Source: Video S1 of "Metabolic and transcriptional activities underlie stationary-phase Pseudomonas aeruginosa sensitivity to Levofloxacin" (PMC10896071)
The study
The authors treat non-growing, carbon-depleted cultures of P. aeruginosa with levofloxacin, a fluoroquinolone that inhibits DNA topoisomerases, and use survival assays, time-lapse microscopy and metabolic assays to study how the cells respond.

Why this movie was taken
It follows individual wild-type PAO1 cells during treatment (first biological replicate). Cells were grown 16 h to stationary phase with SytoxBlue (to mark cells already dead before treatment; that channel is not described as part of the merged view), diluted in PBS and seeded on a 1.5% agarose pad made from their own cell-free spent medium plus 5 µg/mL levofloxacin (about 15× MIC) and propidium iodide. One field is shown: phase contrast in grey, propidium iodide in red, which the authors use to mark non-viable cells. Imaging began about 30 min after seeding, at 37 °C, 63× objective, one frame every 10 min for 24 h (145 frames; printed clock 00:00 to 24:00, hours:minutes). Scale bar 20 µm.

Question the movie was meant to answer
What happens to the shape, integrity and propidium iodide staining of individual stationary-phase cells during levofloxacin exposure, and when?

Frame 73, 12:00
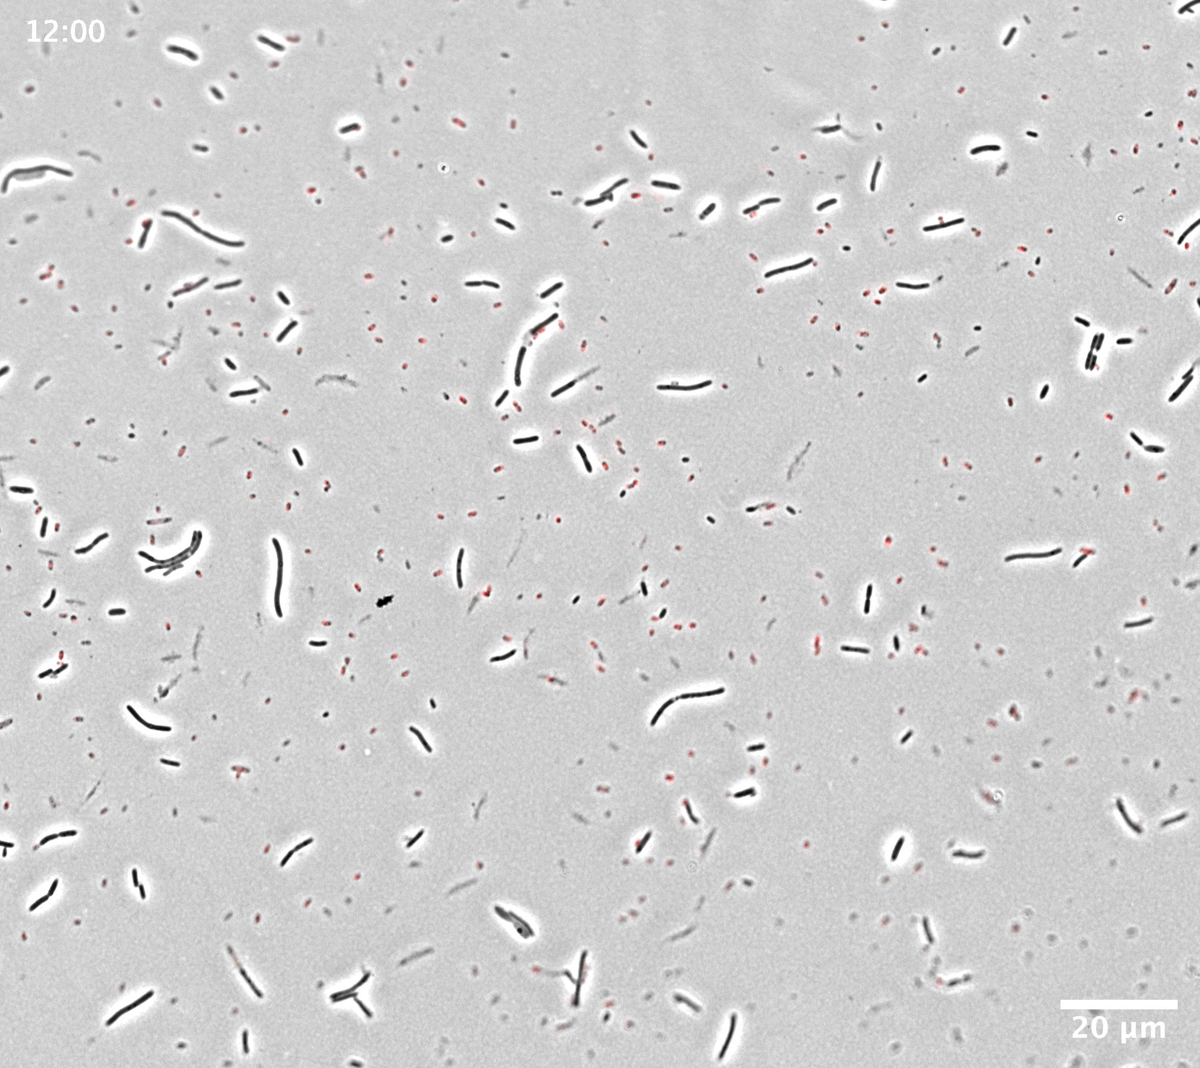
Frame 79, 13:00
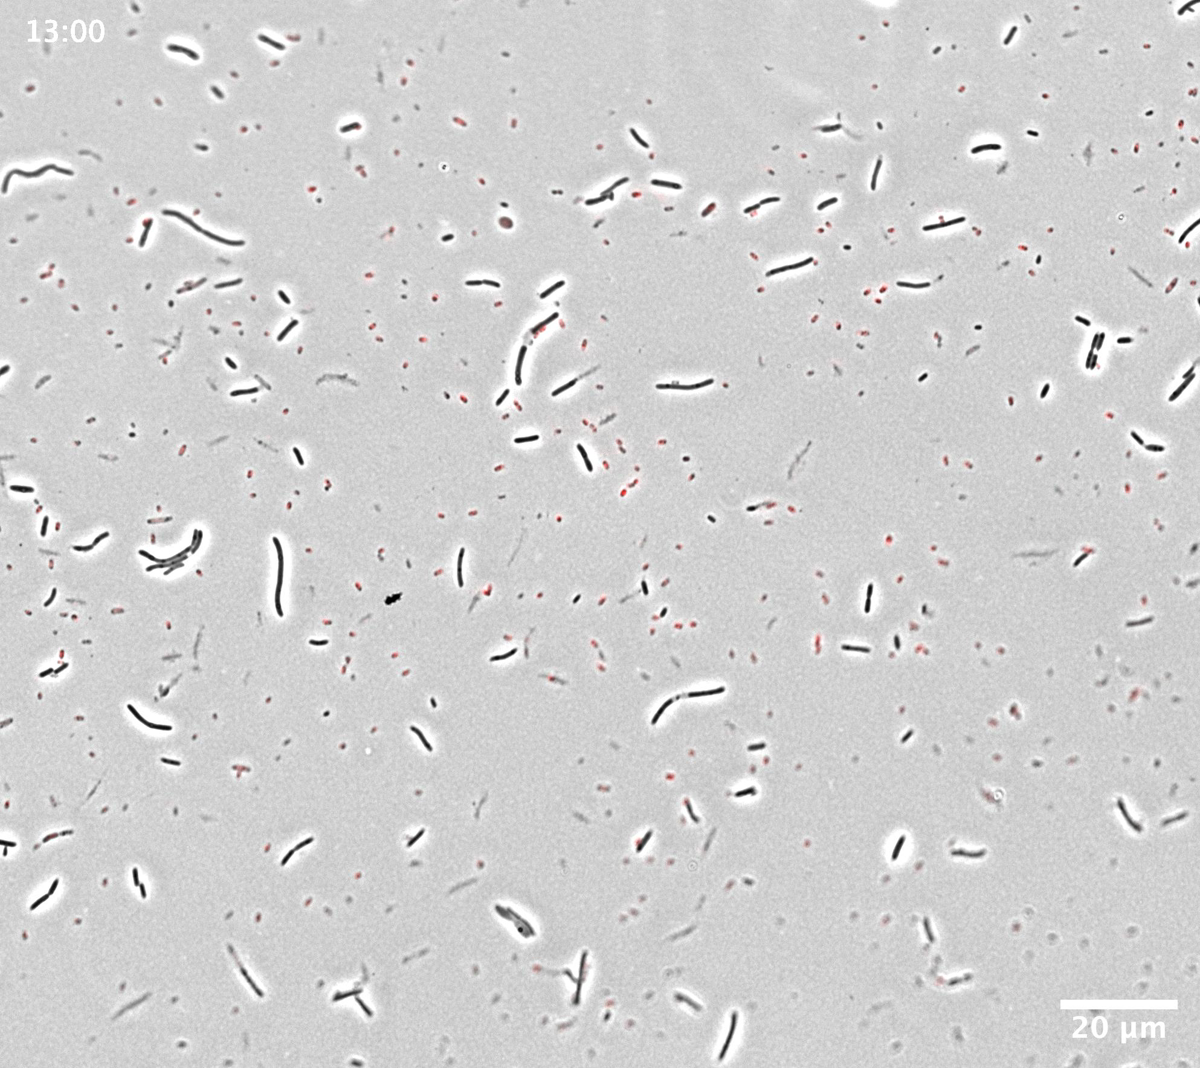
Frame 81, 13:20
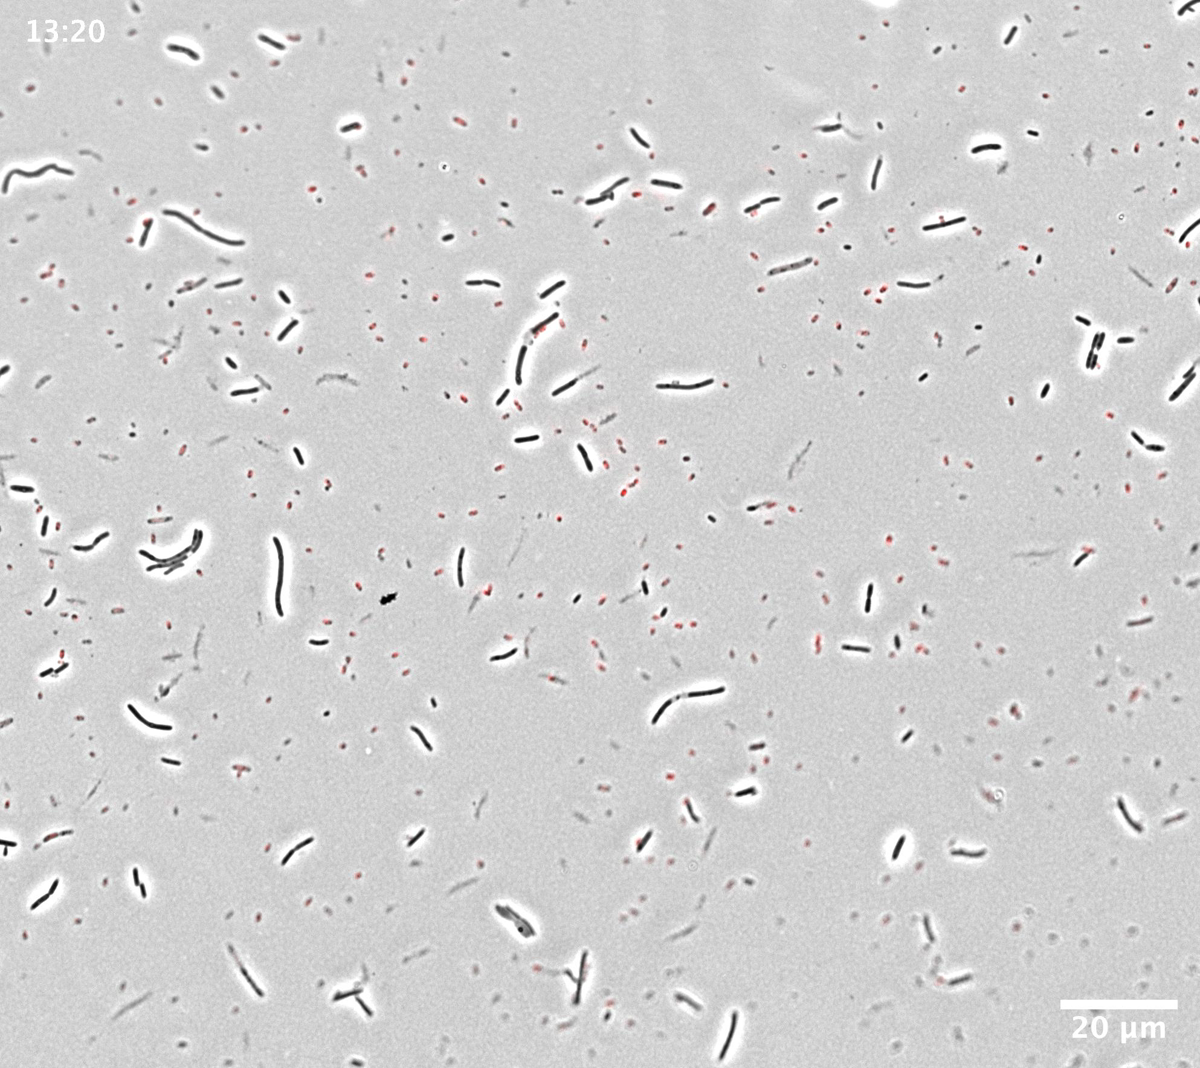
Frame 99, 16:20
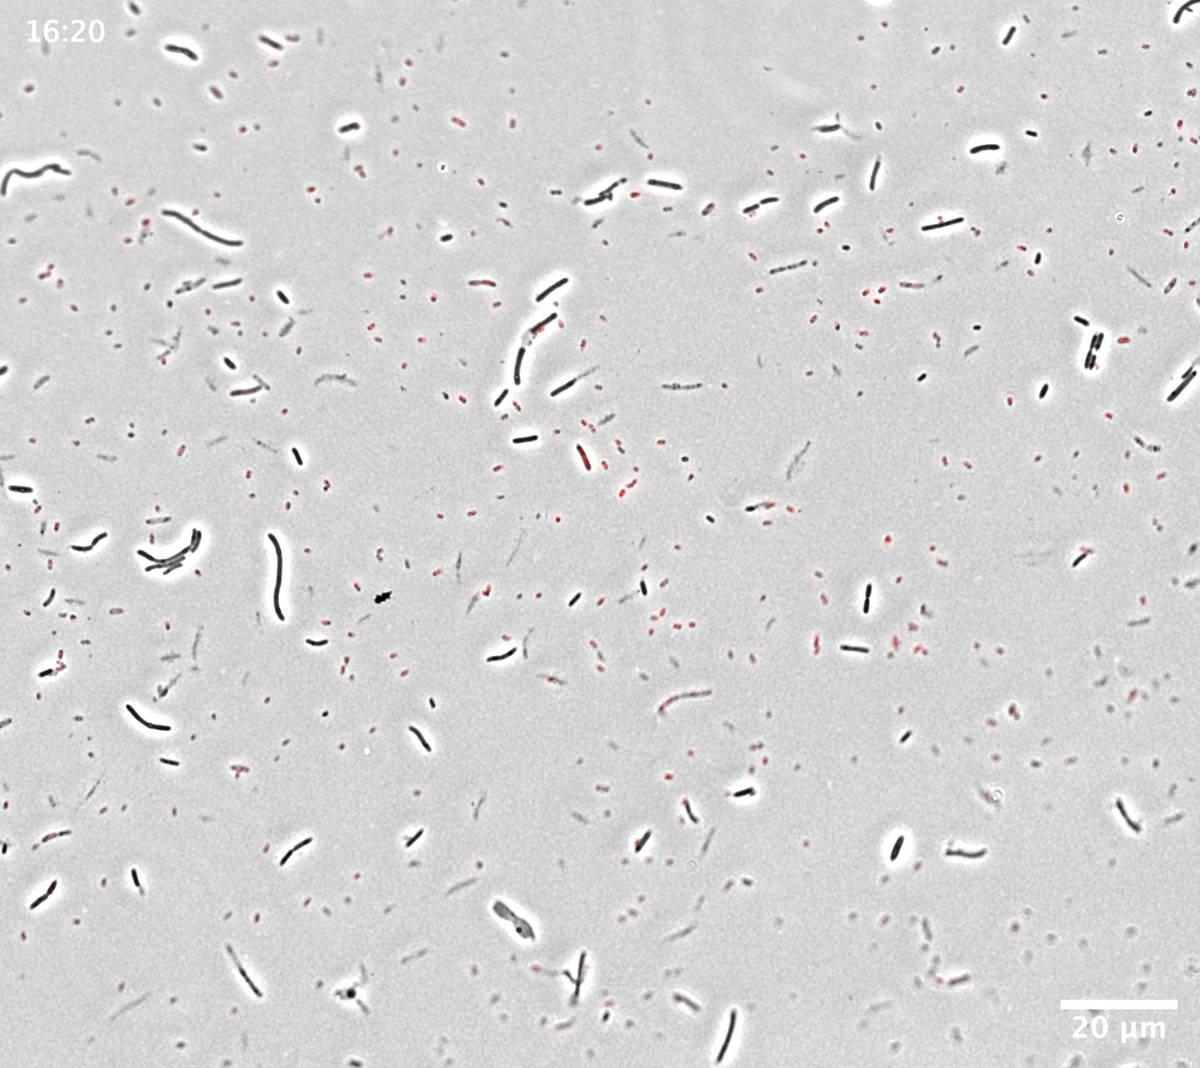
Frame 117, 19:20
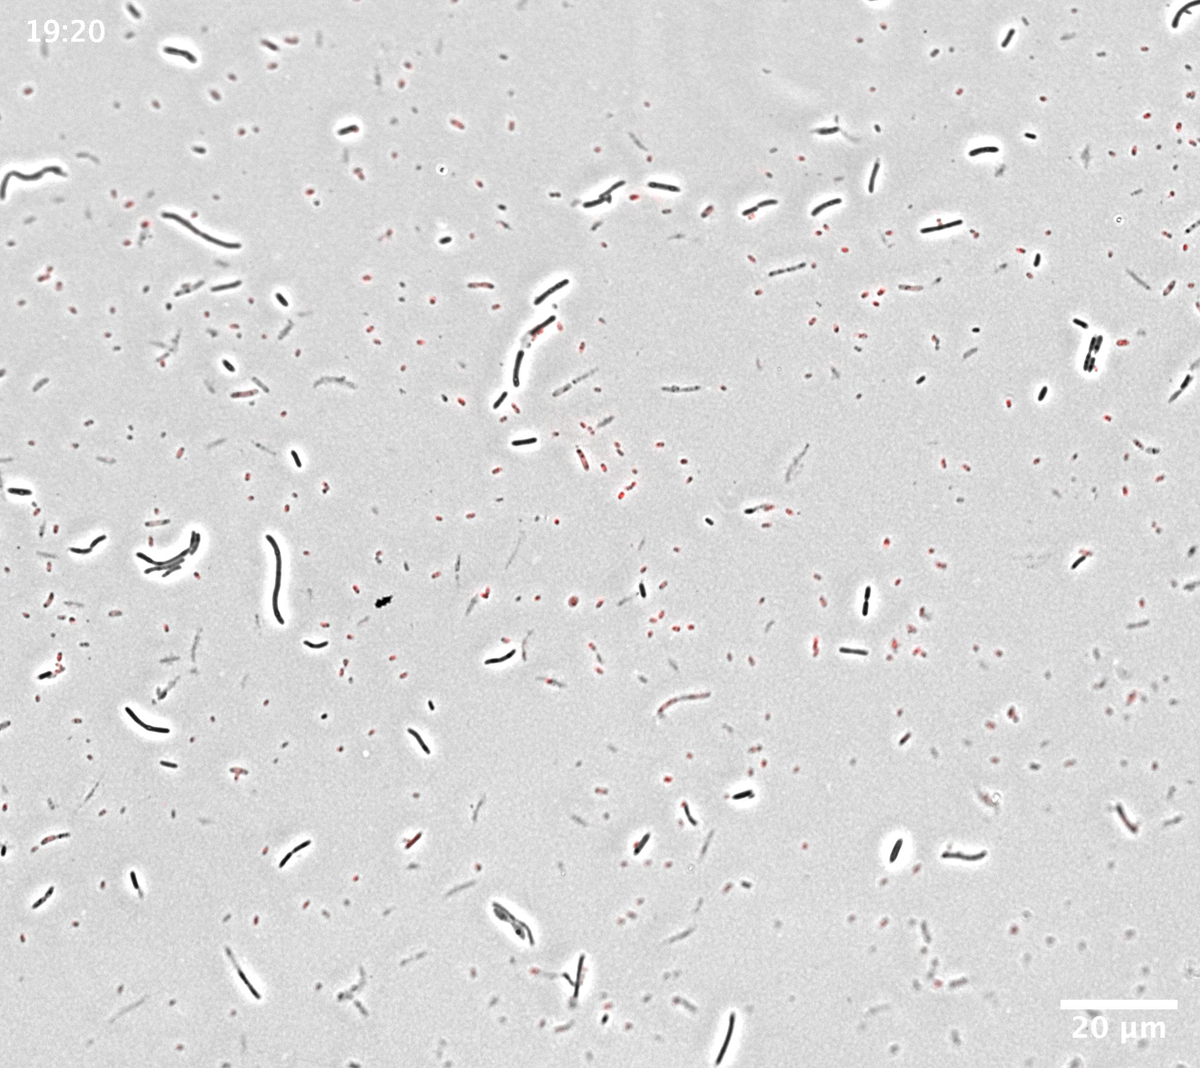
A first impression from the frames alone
Long-lived mid-length cytoplasmic gaps that refill minutes before dye entry and collapse. Seen: a pale gap opens at mid-length inside a continuous outline, lasts from about 1 to 13 hours, then fills as the flanking dense segments turn grey. Propidium iodide and shortening follow within about 10-20 minutes. In the central chain, density is redistributed rather than lost. Inference: the cytoplasm retracts from mid-cell inside one outer envelope, perhaps at a failed division site or a DNA-free zone. Inner-membrane rupture then floods the space before the outer envelope admits dye. If so, inner-membrane failure and dye entry are separate steps, and the gap marks a doomed but long-lived state. Two abutting cells or a dead short middle compartment remain possible.

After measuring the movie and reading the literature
Pale gaps refill shortly before drug-treated bacteria die
In eight long levofloxacin-treated Pseudomonas cells the contents drew back to leave a pale gap for half an hour to 13 hours, then spread back into it 10 minutes to about 2 hours before a death dye clearly entered; why this happens was not tested.

What cannot be decided comes first: no marker in these movies shows which membrane bounds the gap, and no drug-free movie is listed. The sequence below is seen; its cause is inferred.

In a few levofloxacin-treated PAO1 filaments the dense cell body draws back within an unbroken outline and leaves a pale gap. Later the gap fills, and propidium iodide follows. I followed nine gap cells in three movies. All 8 that refilled did so before red clearly rose (15, 28); the ninth was still open and dye-free at the last look (19).

The three named rods behave as reported (5-7). In the rod above centre the gap widens gradually and its flanks darken, as expected of a shrinking, concentrating cytoplasm (15). The central chain kept its gap 12.8 h; at refill its dark length rose from 11.9 to 14.7 µm and it turned paler. Filling can be one-sided: the rod above centre filled from the right while the left stayed dense and dye-free, and the lower-centre rod filled its two gaps 40 minutes apart. Separate compartments inside one outline are therefore plausible.

Several measurements limit the reading. Darkness along the axis changed by -11% to +13% at refill, and had already fallen 13-22% while three of the gaps were open, so 'density is only redistributed' is not established. The delay to dye ranges from 10 minutes to about 110 minutes, and collapse may lag by hours (28). Some gaps lie off-centre or at a pole. Three narrow pale breaks in the recA movie never led to dye and may be abutting cells (20). Rods without gaps can also turn grey just before collapse (29), so the gap may merely make a common step visible.

It repeats in PAO1 replicate 2 (two filaments) and in the recA knockout (two), so RecA is not required there. None was found in one sparse PA14 movie; five movies were not opened.

The best reading is plasmolysis followed by inner-barrier failure inside a still-closed outer envelope. Re-swelling of an intact cytoplasm after ion leak remains a serious rival: one replicate-2 filament returned to its pre-gap darkness.

Wong and colleagues (38) showed with markers that fluoroquinolones condense E. coli cytoplasm and enlarge the periplasm, and most such cells later lyse; starved E. coli reach plasmolysis too (39). What is left as new is spontaneous refilling before the dye signal in starved P. aeruginosa. The source text, Figs 2 and 3, and the searched supplement score six time points and do not describe it (23-27); the Word supplement's images were not seen. I call it a new case of a known kind.

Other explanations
1. Refill is re-swelling of an unbroken cytoplasm after ion leak, with rupture later: about 40%. For: one S2 filament returned to its pre-gap darkness (6725 before, 6728 after; 28) and took dye slowly over hours; ciprofloxacin-condensed E. coli can briefly re-swell after hypo-osmotic shock (38). Against: refill usually leaves the segment paler than before the gap, and dye often follows within 20 min. Not separable here.
2. Two abutting cells drawing apart: about 5% for the 9 cells followed; likelier for three narrow breaks in S6 (20). Against: a grey outline bridges the gap and one side's contents fill it. Compartments within one outline are plausible: the lower-centre rod's halves fail 40 min apart, and the rod above centre fills from one side.
3. A short dead middle compartment: about 4%. Against: gap edges move over time.
4. Focus, drift, halo or a neighbouring dead cell: about 3% for the named rods. Debris lies beside the chain and the polar-gap cell, but other rods show the same without it. Many raw detector hits were such artefacts (17).
5. Gap at a DNA-free zone or failed division site: untestable; positions vary and only one named rod has an obvious prior constriction.

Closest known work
Nearest: PMC8055701 (Wong et al. 2021; opened by keyword). Same: fluoroquinolone makes phase-light regions between darker phase-dark regions; markers show the inner membrane retracted and the periplasm enlarged; about 90% of condensed cells lyse minutes to hours later. Differs: log-phase E. coli (and B. subtilis); lysis is scored as the cytoplasm turning phase-light. Left as new: spontaneous refilling before the dye signal in 8 of 8 refilled filaments of starved P. aeruginosa PAO1, two of them lacking RecA. The passages read also report transient re-turgor after hypo-osmotic shock in about 10% of ciprofloxacin-condensed cells, so refilling as such has a precedent.
PMC9728487 (opened by keyword): E. coli starvation survival; cites starvation plasmolysis (Shi et al. 2021, not opened) and ion homeostasis. No antibiotic filaments or refilling in the passages read.
PMC10896071 (source, opened, 23): same movies, no gap described.
From memory only, not opened: E. coli mlaA* death, cytoplasm shrinking before inner-membrane rupture.

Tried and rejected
First crops missed two named rods because the thumbnail header was not subtracted (2, 3). First registration script returned nothing (11), replaced (13). Automatic detection gave many false hits from drift (f104-109, f118-124), dust and lysing neighbours (16-18), so no population frequency is claimed. PA14 hits were bright intracellular spots, dye-banded cells or lysis (20). One S1 rod (x199 y639) with one end pale and one dense went straight to pale at f51 with no refill seen (17); it looks like one cell lysing after the other and is not counted. The survey of 29 rods of 6 µm or longer at f61 (29) is affected by rods leaving the mask and was used for examples only; gapped and ungapped deaths were not compared statistically. The axis for one S6 rod (x685 y455) covers only part of it and that field wobbles, so its lengths and darkness are not used. An earlier statement that darkness is almost unchanged at refill, and that dye follows within 60 min, was too narrow and is withdrawn. Several literature searches found nothing relevant (30-33, 35-37).

